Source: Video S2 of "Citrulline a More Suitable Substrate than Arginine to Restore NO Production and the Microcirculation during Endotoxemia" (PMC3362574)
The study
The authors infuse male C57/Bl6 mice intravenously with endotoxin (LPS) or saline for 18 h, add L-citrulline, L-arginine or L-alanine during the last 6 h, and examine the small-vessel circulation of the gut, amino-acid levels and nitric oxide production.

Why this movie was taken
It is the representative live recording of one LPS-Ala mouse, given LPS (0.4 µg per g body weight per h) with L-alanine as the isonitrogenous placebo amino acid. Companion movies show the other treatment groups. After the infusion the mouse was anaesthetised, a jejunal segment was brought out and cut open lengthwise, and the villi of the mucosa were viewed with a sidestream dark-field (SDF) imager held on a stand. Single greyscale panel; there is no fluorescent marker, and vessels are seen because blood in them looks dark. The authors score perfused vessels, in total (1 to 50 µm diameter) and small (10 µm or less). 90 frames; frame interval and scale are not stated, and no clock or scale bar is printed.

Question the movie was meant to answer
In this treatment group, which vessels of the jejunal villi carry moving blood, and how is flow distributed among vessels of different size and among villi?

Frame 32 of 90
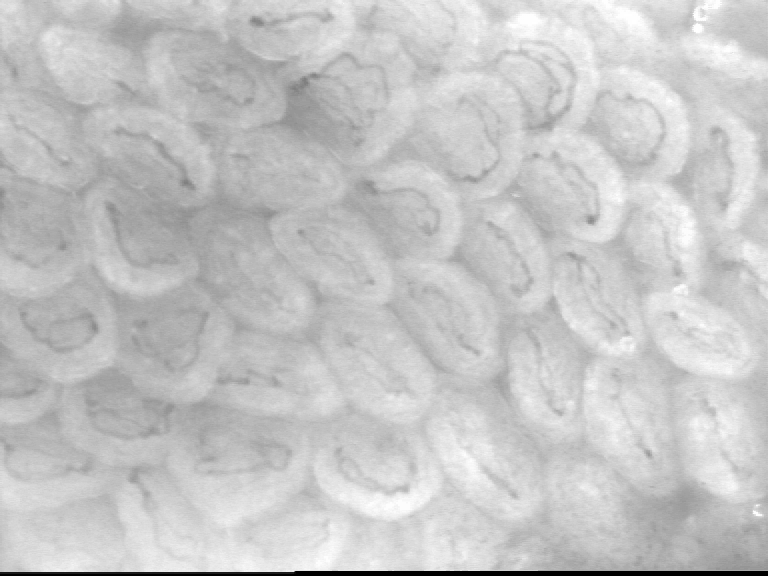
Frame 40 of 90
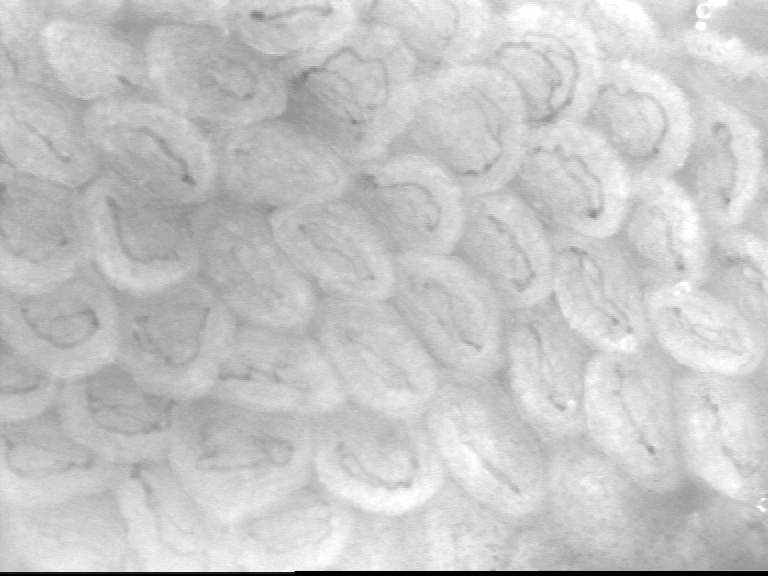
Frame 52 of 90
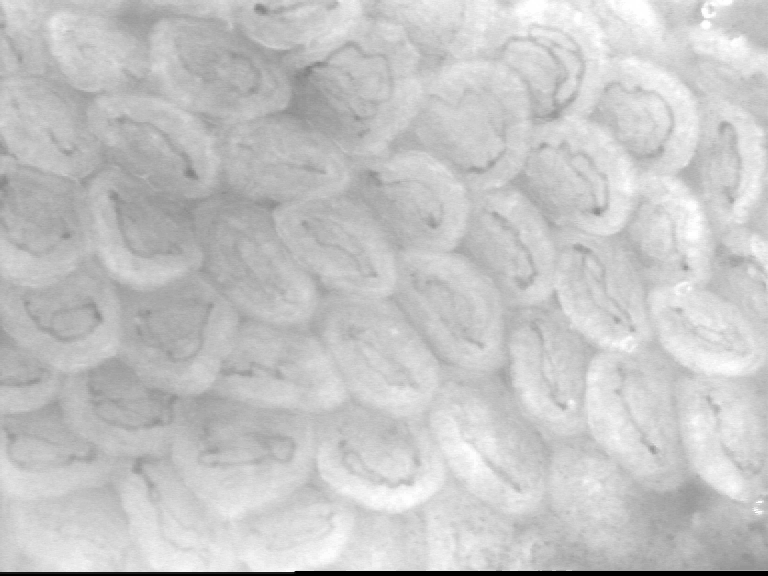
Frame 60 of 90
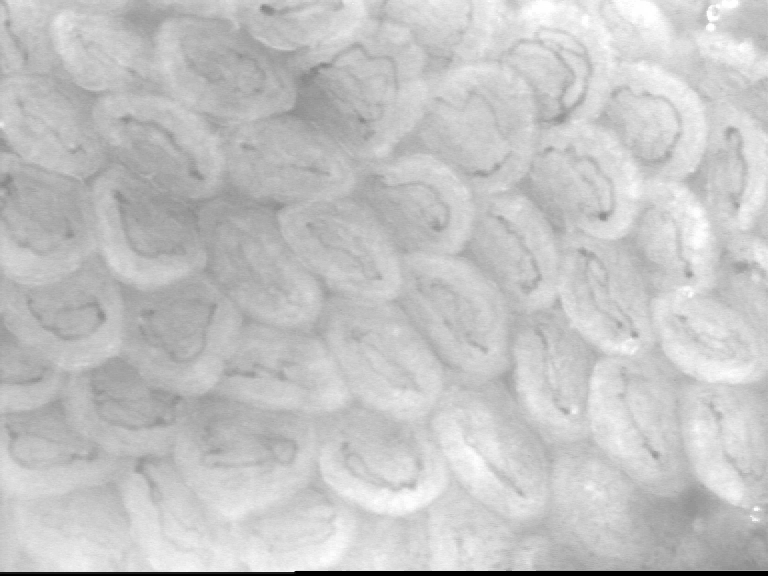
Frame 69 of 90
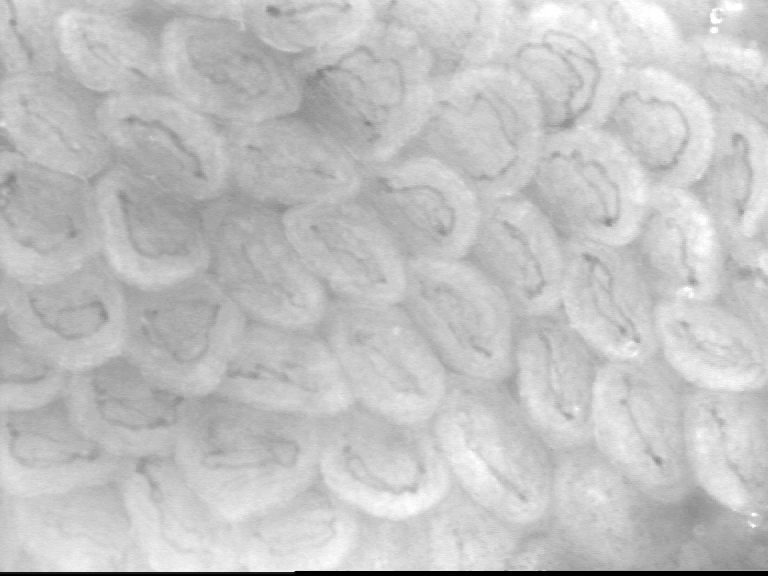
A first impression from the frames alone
Red-cell-poor boluses enter several villi at nearly the same time. Seen: pale stretches start within about ten frames of each other in several separate villi, advance in the existing flow direction and, in the arched and broad villi, are followed by darker blood. Established: red cells and plasma separate at uneven branches and in slow flow. Inference: the near-coincidence goes beyond local washout and may mean that one upstream vessel delivered a plasma-rich column to several villi. It would then serve as a natural tracer of shared supply. Villi could be perfused yet briefly low in haemoglobin.

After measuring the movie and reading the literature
Flow rises in some villi, falls in others
In one short clip of one endotoxin-treated mouse, blood flow sped up in five measurable villi of the gut lining, three of them almost stalled at first, while it slowed in four villi beside them, and short pale slugs of blood with few red cells crossed the ones that sped up.

What could not be tested comes first. The feeding arterioles are out of view, plasma and red cells are unlabelled, and neither blood pressure nor breathing is recorded. The timing test of the slugs came out against the reader's claim.

The pale slugs are real. In three well-fitted vessels, sloped bands travel with the flow and erase 43 to 64% of vessel darkness, and dark blood follows; three more fits are poor. Flanking tissue hardly changes. Low red-cell content is the natural reading, but it is inferred.

They are less simultaneous than reported. Entries fall at frames 37, 47.5, 47.6 and about 57, and a census (6 of 43 segments) shows no clustering beyond chance (p=0.49). Slugs also occur in 3 of 4 other movies, healthy control included. A slug is therefore ordinary.

The less ordinary part is flow speed. Of 48 segments 13 were trackable. Five villi, all left of x=500, sped up 3.4 to 24-fold; three of the five had almost stalled. Four villi, all right of x=510, slowed to 0.10 to 0.33; one segment crossing two villi was set aside. The split has a probability of 2/126 two-sided, but I saw the pattern before testing it, neighbours may not be independent, and early speeds on the right are uncertain: one merged estimate reads zero there. Most villi in view were not measurable. The pattern repeats in 0 of 4 other movies, of which only LPS-arginine had as many as six trackable vessels (0.54 to 2.2-fold); two slow NaCl-citrulline vessels also changed oppositely (2.44 and 0.50).

Where did the slugs form? Before entry only 59 to 115 px of column had passed, roughly 75 to 140 µm by the Fig. 3C bar, while the villi lie up to 320 px apart, and one gap was already in view. That favours local separation in slowly fed villi, as in model networks where red cells take the faster branch, over one shared column. Upstream calibre is unknown, so this is an inference. Slugs in fast vessels of other movies, and pale streaks in one slowing villus, show that a restart is not required.

The cause of the speed change is open. Vessel tone or network redistribution is possible; so is strain, since the field moves about 12 px during the change. Some acceleration is earlier, which weakens but does not exclude it.

The paper reports counts and stills (Figs 2, 3, S2) and text (20, 26, 32) without any such event; Table S1 and Methods S1 were unavailable. The nearest study opened classes pig villi as continuous, intermittent or stopped. What is left as new is the opposed change in 5 and 4 villi within one clip of one mouse.

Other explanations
1. One upstream plasma column shared by several villi (the reader's inference), about 15%. For: broad and arched vessels agree within 0.1 frame. Against: entries span 37 to 57; p=0.49; displaced columns look too short, subject to unknown upstream calibre. For the remaining 30% or so the origin of the slugs cannot be told.
2. Mechanical cause of the speed change (breathing, peristalsis or strain), about 35%. For: the field moves about 12 px in frames 24-45, during much of the speed change; right-hand villi shift up to 7 px against the field before frame 40, and left and right separate by up to 14 px from the field median later. Against: acceleration is visible by frames 12-24 and is gradual. Not excluded.
3. Independent fluctuation of each villus, grouped by chance, about 20%. Against: 5 and 4 villi separate perfectly, 1/126 one-sided or 2/126 two-sided, post hoc and with neighbours treated as independent.
4. Focus or brightness artefact, under 3% for the slugs: sloped bands, stable flanks. A contrast step near frame 37 in lower-right vessels is optical and not counted.
5. White cell or bubble, under 10%: slugs span about 35 to 60 px, far longer than one leukocyte.

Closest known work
Nearest: PMC5494430 (opened), SDF of pig jejunal villi in septic shock; each villus classed by predominant flow as continuous, intermittent or sluggish, or stopped. Same: uneven and intermittent flow among villi in sepsis. Left as new: speeds followed within one clip, rising in 5 villi while falling in 4 neighbours, and the slugs.
PMC7571285 (opened): microfluidic networks; red cells mostly enter the faster branch. Same: a mechanism for cell-poor blood in slow branches. Differs: in vitro.
PMC7760140 (opened): review of intestinal microcirculation imaging; the passages on villi and vasomotion report no such event.
Abstracts only, not opened: PMC6750893 (red cells and flow in brain networks), PMC12472017 (mouse sublingual SDF, sepsis and vasomotion), PMC12425429 (flowmotion). The search was limited to open-access abstracts.

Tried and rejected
First registration run returned nothing; a lighter one worked (12). Row correlation was biased to zero speed by fixed contrast (14), so windowed semblance with a frame-shuffle null was used (18, 30); the merged speeds of a check still carry some of that bias. Slug clustering as evidence of shared supply: rejected, p=0.49; LPS-Cit p=0.10, NaCl-Cit p=0.21, control p=0.92 (24). Focus and brightness: rejected for the slugs (1, 19). Vessels faster than about 10 px/frame and most lower-left villi could not be tracked. The villus at (729,158) on the far right was not trackable, so the left-right split is untested there. Tissue motion was measured and could not be excluded (25).

